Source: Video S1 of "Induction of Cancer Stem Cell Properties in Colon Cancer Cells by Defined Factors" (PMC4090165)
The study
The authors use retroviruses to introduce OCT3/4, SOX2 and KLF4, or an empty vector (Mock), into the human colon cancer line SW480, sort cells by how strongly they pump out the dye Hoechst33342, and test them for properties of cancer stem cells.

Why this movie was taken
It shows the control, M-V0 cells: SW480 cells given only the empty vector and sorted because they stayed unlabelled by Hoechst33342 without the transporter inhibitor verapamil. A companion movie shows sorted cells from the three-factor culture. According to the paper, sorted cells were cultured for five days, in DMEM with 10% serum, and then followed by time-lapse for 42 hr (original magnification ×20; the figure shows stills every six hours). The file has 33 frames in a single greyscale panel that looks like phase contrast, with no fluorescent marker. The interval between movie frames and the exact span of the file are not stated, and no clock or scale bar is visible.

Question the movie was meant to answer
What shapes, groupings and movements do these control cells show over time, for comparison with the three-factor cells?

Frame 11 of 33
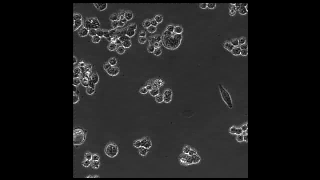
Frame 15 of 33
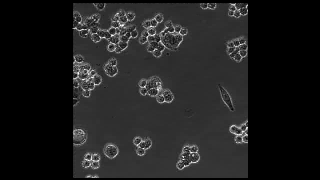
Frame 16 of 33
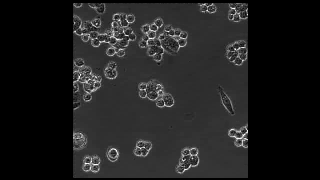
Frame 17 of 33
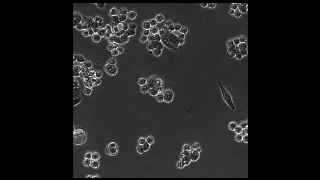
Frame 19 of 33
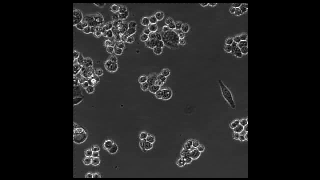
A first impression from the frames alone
Control cells make two colony architectures side by side. Seen: some colonies remain grape-like with crisp borders around every cell through frame 33, while others repeatedly become broad granular masses with smooth rims and hidden borders. The central group does this while still small, so size alone is not a sufficient explanation. Known from the notes: SW480 is morphologically mixed. Inference: colonies may inherit different adhesion or contractility states. The compact smooth type resembles masses described in the three-factor companion, so that morphology alone cannot indicate factor activity.

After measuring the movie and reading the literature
Control colon cancer colonies mix two textures
In one control movie, colon cancer colonies range from bunches of sharply outlined round cells to smooth granular patches with hidden cell edges, often within the same colony; colonies partly keep their rank over time, but they do not form two separate classes and the cause was not tested.

What cannot be tested comes first. There is one control field, no marker, no nuclear label and no subclone, so inherited adhesion or contractility states are untested, and a founder effect cannot be separated from size.

What is seen is coexistence. Some control groups are bunches of round cells with bright individual outlines; others have granular areas with a smooth rim and few visible borders. The looks mix within colonies: three of the five enlarged colonies plainly contain both, and outlined cells are detected in 8 of 8 regions at the last frame. The central colony begins as a cell that spreads into a granular body next to a pair of small round cells, and ends smooth above and outlined below.

A ring-outline measure separates the control field from the three-factor movie (0.46 and 0.17). Across eight control regions it runs from 0.65 to 0.31 in steps, with no gap above 0.12 at the main threshold. Two classes are therefore not shown, though eight regions cannot exclude them. Four of the five individual groups named by the first reader or nearly so fall at the expected ends; far-right does not.

Two checks changed my first reading. Colonies do keep a moderate rank from frames 10-21 to 22-33 (rho 0.67 to 0.86 over three thresholds), and half or more of the variance lies between colonies. That favours the first reader. From frames 3-9 the link is weak (0.17 to 0.67, none significant), so a bias set by the founder is unproven. Reversal of look is credible in only one of eight colonies, bottom-right. Size counts against a purely intrinsic state: bigger colonies score smoother (rho -0.48 to -0.79), significantly at one threshold of three.

Text in the source assigns clear-edged colonies to the control and unclear-edged ones to three-factor cells. Its Fig 5B and Fig 4A nevertheless show smooth patches in mock cells. Morphology of one patch therefore cannot identify factor activity, although proportions differ strongly in these two movies. Fig S5 shows that sorted M-V0 cells were again mixed in dye efflux by day 23.

SW480 is already known to hold several interconverting morphologies (PMC11379671). What remains new is a small per-colony time course. Growth per frame also drops more than fourfold after frame 8, which with by-eye matching to Fig 5B suggests uneven frame timing, about 3 h then 1 h.

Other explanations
1) Size, crowding or maturation explains most of it (about 25%). For: late-area rho -0.48 to -0.79, early-area -0.57 to -0.76; -0.71 and -0.75 within central and far-right. Against: significant at only one of three thresholds; similar-sized lower-left and far-right differ at frame 33 (0.71 vs 0.39 at about 530 px), though both are edge-clipped; central is granular while small.
2) Two stable inherited colony states (about 15%). For: rank persistence 0.67-0.86 after frame 10, between-colony variance share 0.50-0.65, lower-left steady. Against: no clear gap, mixed colonies, early-to-late rank weak (0.17-0.67), far-right decline 0.79 to 0.39, bottom-right reversal. Persistence over hours may be simple temporal continuity and is not heritability.
3) Focus, compression or detector artefact as the main cause (about 5%). Against: both looks side by side, stable sharpness, same in paper stills. For: frame noise SD 0.02-0.12, and packed polygonal cells lose ring fit.
Large polyploid or multinucleate cells may contribute to smooth bodies; not testable without nuclei.

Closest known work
Nearest opened: PMC11379671: unmodified SW480 contains cobblestone EpCAM-high, spindle EpCAM-low and compact spheroid-like cells; EpCAM-high and -low interconvert, spheres are more fixed. Same: several colony forms in this line without added factors. Different: marker-sorted populations, not unlabelled colonies followed in one movie; its 'grape-like' form is adherent cells in collagen. Left as new: only the per-colony time course in a mock control (8 colonies, 1 field), and that control patches resemble the 'unclear edge' look. PMC6527395 (passages opened): confluence and TGF-beta alter SW480 E-cadherin; no colony architecture in passages read. PMC8192123 (abstract only): plastic EpCAM-low colon cancer cells. PMC4072622 (abstract only): epithelial-to-round transition in HCT-8.

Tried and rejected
First mask filled the field and was discarded. Second mask missed halo-poor smooth areas; broader mask with stricter rings used instead. General reversible switching: proposed in my first draft, withdrawn after a check (credible in 1 of 8). No persistence of type: also withdrawn (rank persistence after frame 10). Two separate classes: not supported, not excluded at n=8. Focus loss rejected. Even frame interval thought unlikely. Not run: blind scoring, manual outlines.

